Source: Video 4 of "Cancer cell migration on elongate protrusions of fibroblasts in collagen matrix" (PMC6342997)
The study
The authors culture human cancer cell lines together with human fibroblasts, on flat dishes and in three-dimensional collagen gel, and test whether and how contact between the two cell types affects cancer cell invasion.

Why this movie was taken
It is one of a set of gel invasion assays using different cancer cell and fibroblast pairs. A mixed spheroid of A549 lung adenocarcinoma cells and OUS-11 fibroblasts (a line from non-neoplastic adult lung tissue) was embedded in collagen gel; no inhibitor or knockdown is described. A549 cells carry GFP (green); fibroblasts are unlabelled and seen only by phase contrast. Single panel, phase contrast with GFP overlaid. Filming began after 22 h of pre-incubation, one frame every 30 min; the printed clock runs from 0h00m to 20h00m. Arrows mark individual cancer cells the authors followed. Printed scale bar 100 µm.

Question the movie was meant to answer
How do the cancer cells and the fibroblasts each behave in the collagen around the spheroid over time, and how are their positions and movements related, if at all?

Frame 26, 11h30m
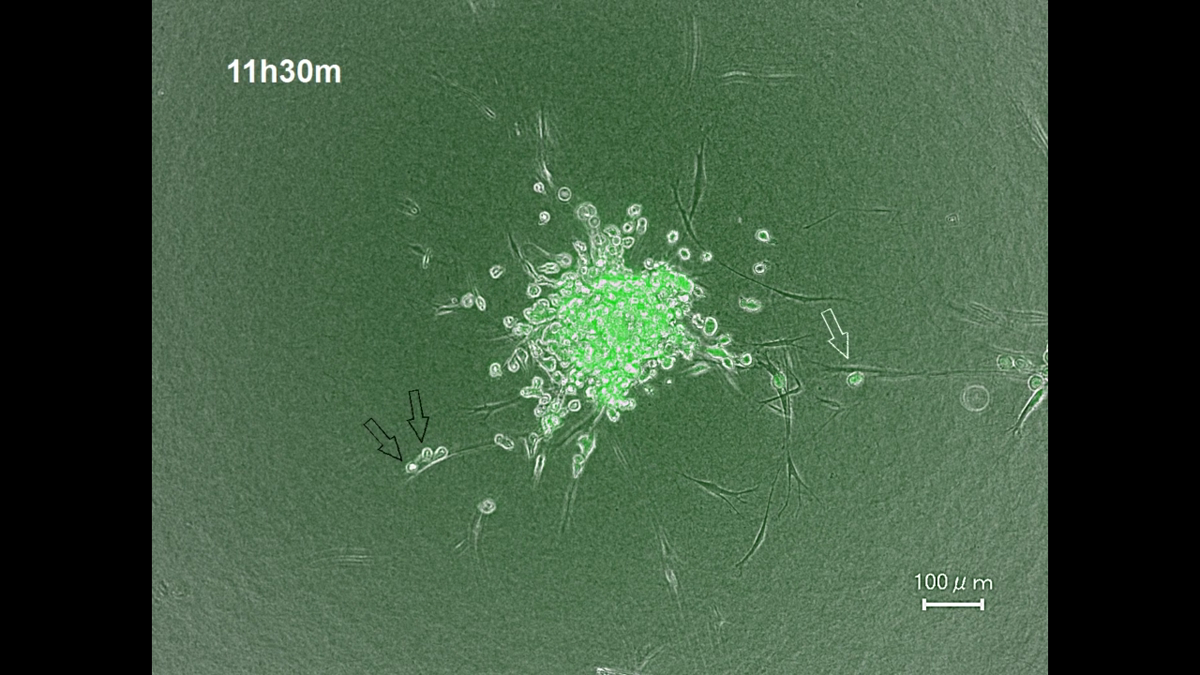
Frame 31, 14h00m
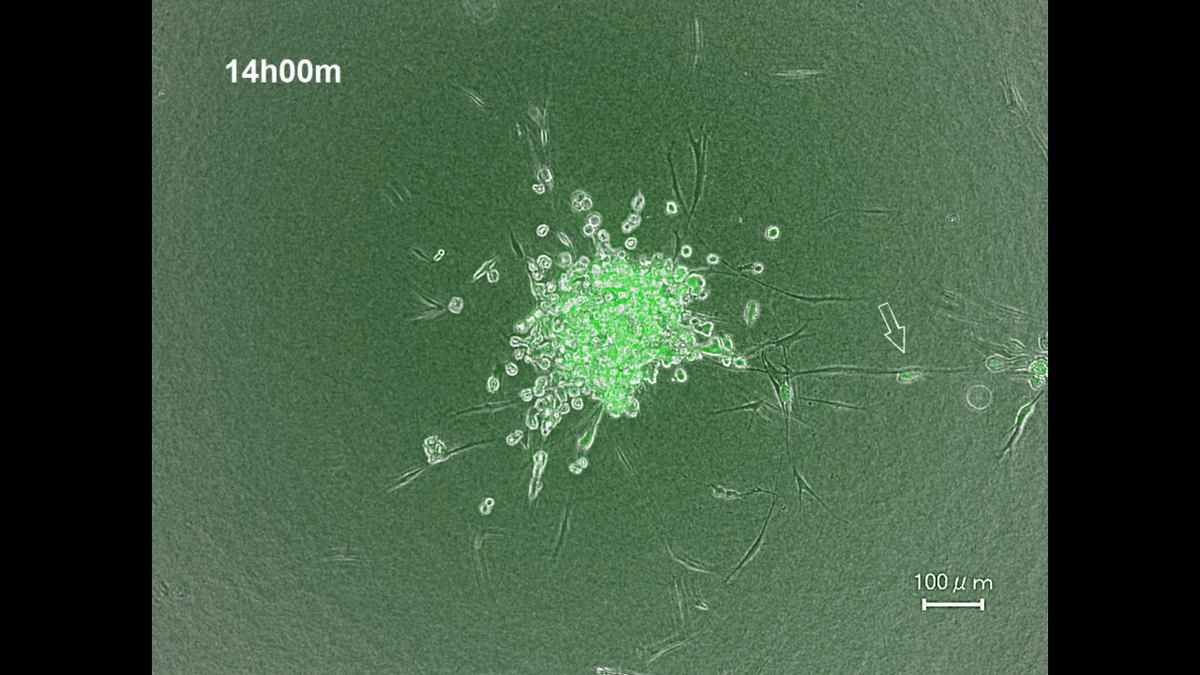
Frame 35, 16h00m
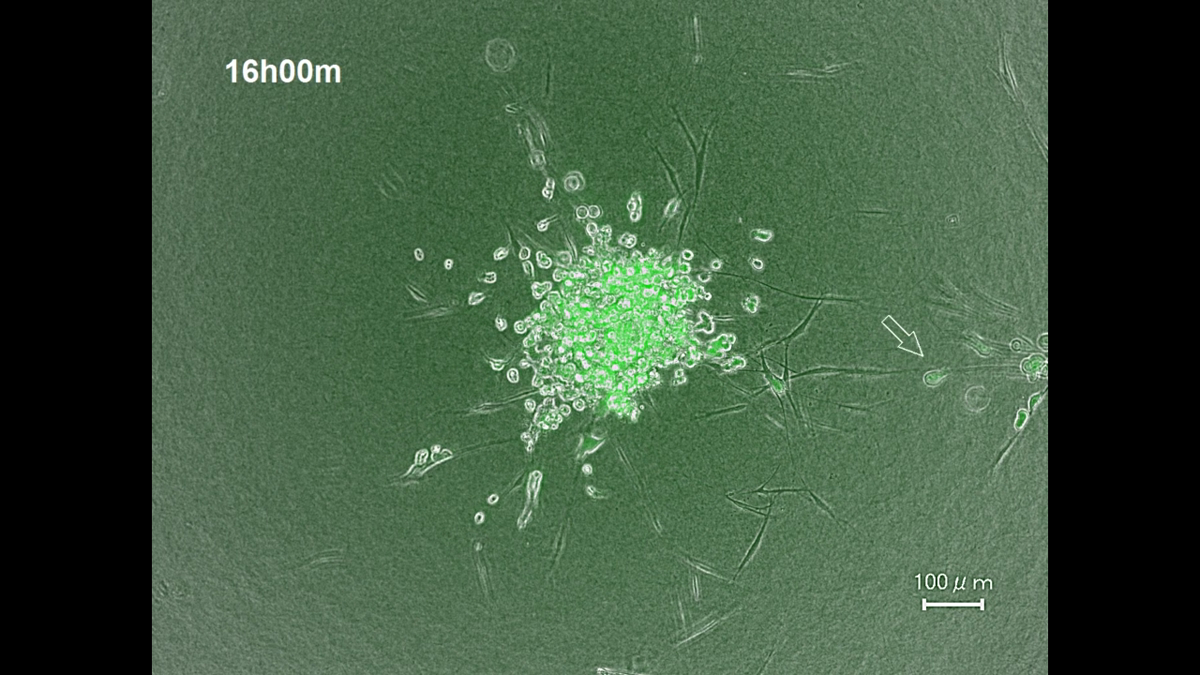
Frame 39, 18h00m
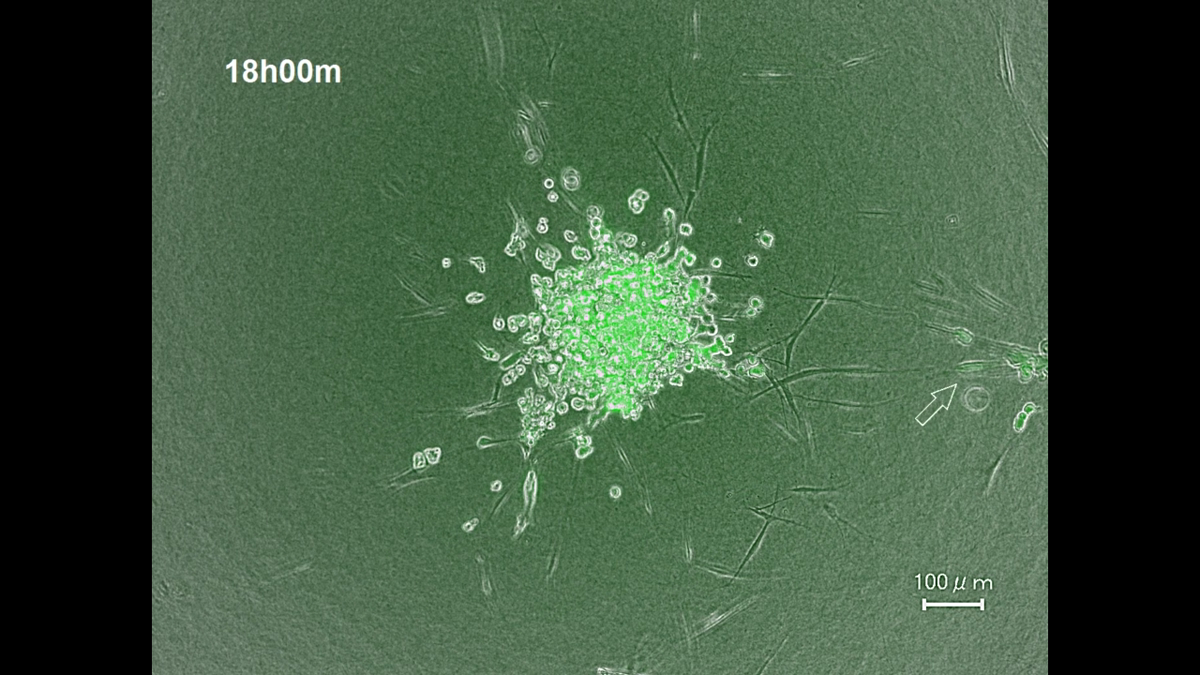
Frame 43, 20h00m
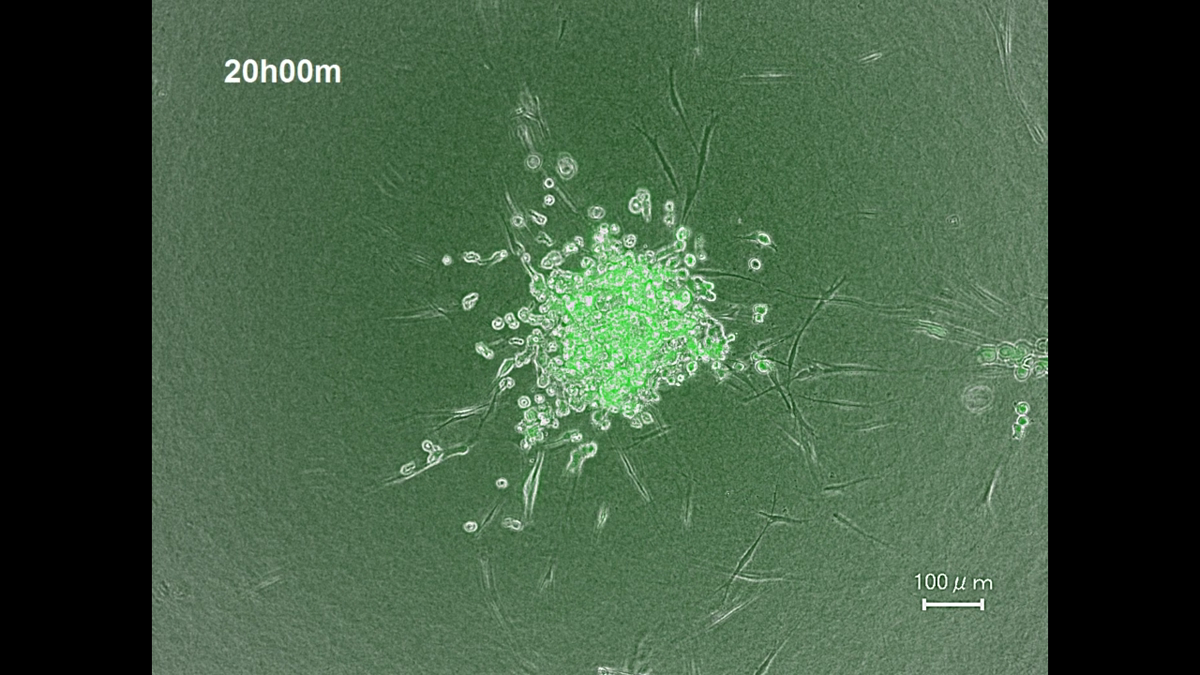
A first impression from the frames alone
A cancer cell travels against the direction in which its fibroblast grew. Seen: the process tip had advanced toward the spheroid, yet the daughter moves away from the spheroid along it, about 85 µm between 11h30m and 14h00m, then further. Inference: towing by the fibroblast's advance cannot explain this, so the cell probably reads the fibroblast as a track with no obligatory direction. Crawling on fibroblasts is the study's general topic; movement opposed to fibroblast polarity is the informative part. Rearward surface or actin flow in the fibroblast could instead carry an attached cell backwards, so this is not proof of autonomous crawling.

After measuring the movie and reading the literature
One cancer cell moves against an advancing fibroblast
In one movie, one lung cancer cell boarded a fibroblast that was growing towards it and moved the other way, so forward towing did not move it then; why it went that way, and whether it crawled or was partly carried, was not tested.

What could not be tested comes first. Showing active crawling needs markers on the fibroblast surface, or inhibition of one cell type; neither exists in this movie. The substitute, following texture ahead of the cell, was inconclusive: mostly zero shift, with weak rightward peaks at longer lags that slightly favour rearward flow.

What is seen is narrower than the first reader's title. One fibroblast grows in from the right edge, its tip moving about 160 µm toward the spheroid in frames 10-28. One A549 cell waits beside the tip in frames 18-23, boards it, and moves away from the spheroid: 85 µm in frames 26-31 and 161 µm by frame 37, near 30 µm/h. The gel is still and the relevant frames are not repeated. In frames 24-28 tip and cell move in opposite directions, 46 µm against 33 µm. Most of the fast run comes as or after the tip reaches other fibroblasts, although the thick region behind the cell still drifts toward the spheroid. In 1 of 1 encounter, then, forward towing is excluded for the two hours of strict overlap.

The line is not clearly one fibroblast. A gap near x=928 by frames 26-28, and the faint thread under the cell later, fit the authors' description of a cell changing four fibroblasts. The later run may be on another substrate.

Self-driven crawling without obligatory direction is the best explanation. One black-arrow cell running inward and then outward on the lower-left string supports it, because a steady conveyor would carry cells one way. Rearward flow, transfer to another track, and attraction to the right-edge cells remain open. None of three other movies gives a clear repeat; Video 3 has only a related scene beside a withdrawing process.

The source paper holds most of this. Fig. 3c shows the same cell, Fig. 3d the reciprocating pair, the Results mention reversals, and the Discussion calls fibroblasts tracks rather than traction vehicles. Fig. 7d and Fig. S4f, fixed or still images of the same cell pair by their captions, were not opened. The nearest other paper I opened, PMC10431708, concerns tracks that fibroblasts leave behind. What is left as new is one measured encounter consistent with the authors' own model. That is modest, and worth a labelled repeat only if the rearward-flow question matters.

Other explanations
1. Towing by the advancing fibroblast: excluded for frames 24-28, opposite signs. Under 3%.

2. Rearward fibroblast surface or actin flow carries or helps the cell: about 15%, not excluded. Measurements in its favour: moving windows ahead of the cell gave 0, 6, 10 px rightward at lags 1, 2, 3, correlations 0.59, 0.43, 0.35, and fixed windows at x 920 and 930, frames 24-31, gave 0, 2, 7 and 0, 1, 5 px (correlations falling to 0.34 and 0.46). The moving window follows the cell and is biased. Against: the window at x 940 gave 0, 0, 1 px; even 7 px per 1.5 h is about 8 µm/h, a quarter of the cell's speed; and cells reverse on one string. Static gel texture alone also gives near-zero shifts, so the test is weak both ways.

3. Transfer to another fibroblast, retraction fibre or collagen line: about 12% for the whole run, likely after about frame 31 (gap near x=928, faint thread). The authors count four fibroblasts on this cell's route.

4. Attraction to the right-edge group, or persistence of earlier rightward movement (from about frame 12): possible reason for the direction, compatible with crawling, untested.

5. Gel drift, splice or arrow artefact: excluded.

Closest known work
Nearest: PMC6342997 (source, opened): same cell, reversals described, same track-not-tow conclusion. Left as new: only the measured opposition between this cell and the advancing fibroblast tip (1 encounter).

PMC10431708 (opened in part): fibroblasts leave membranous tracks from retraction fibres; cancer cells adhere to and follow them. Differs: tracks without the live fibroblast, mainly 2D; no opposite-direction report in the passages read.

PMC7600195 (opened in part): fibroblast-guided cancer cell movement with contracting filaments, closer to hauling.

PMC7552779 (opened in part): fibronectin tracks used by following fibroblasts; no cancer cells.

PMC5253696 (abstract opening only): carcinoma migration on fibrillar fibronectin.

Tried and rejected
Automatic tracking of the second green cell jumped to a bright neighbour, so it was read by eye. Automatic tip and dark-extent estimates were noisy and not used. The flow test has limits: its positive control on the cell peaked at 6 px per frame against 8-9 px tracked; windows ahead of the cell give zero shift before the cell arrives too (frames 18-24), so static texture dominates; the rightward peaks at longer lags are weak and listed under rivals. The window at x 890 in frames 29-37 gives +13 to +15 px because the cell itself crosses it. The feature at x 935-965 looks like a gap or a second process. In the searches no title or abstract opening stated the opposed-direction case.

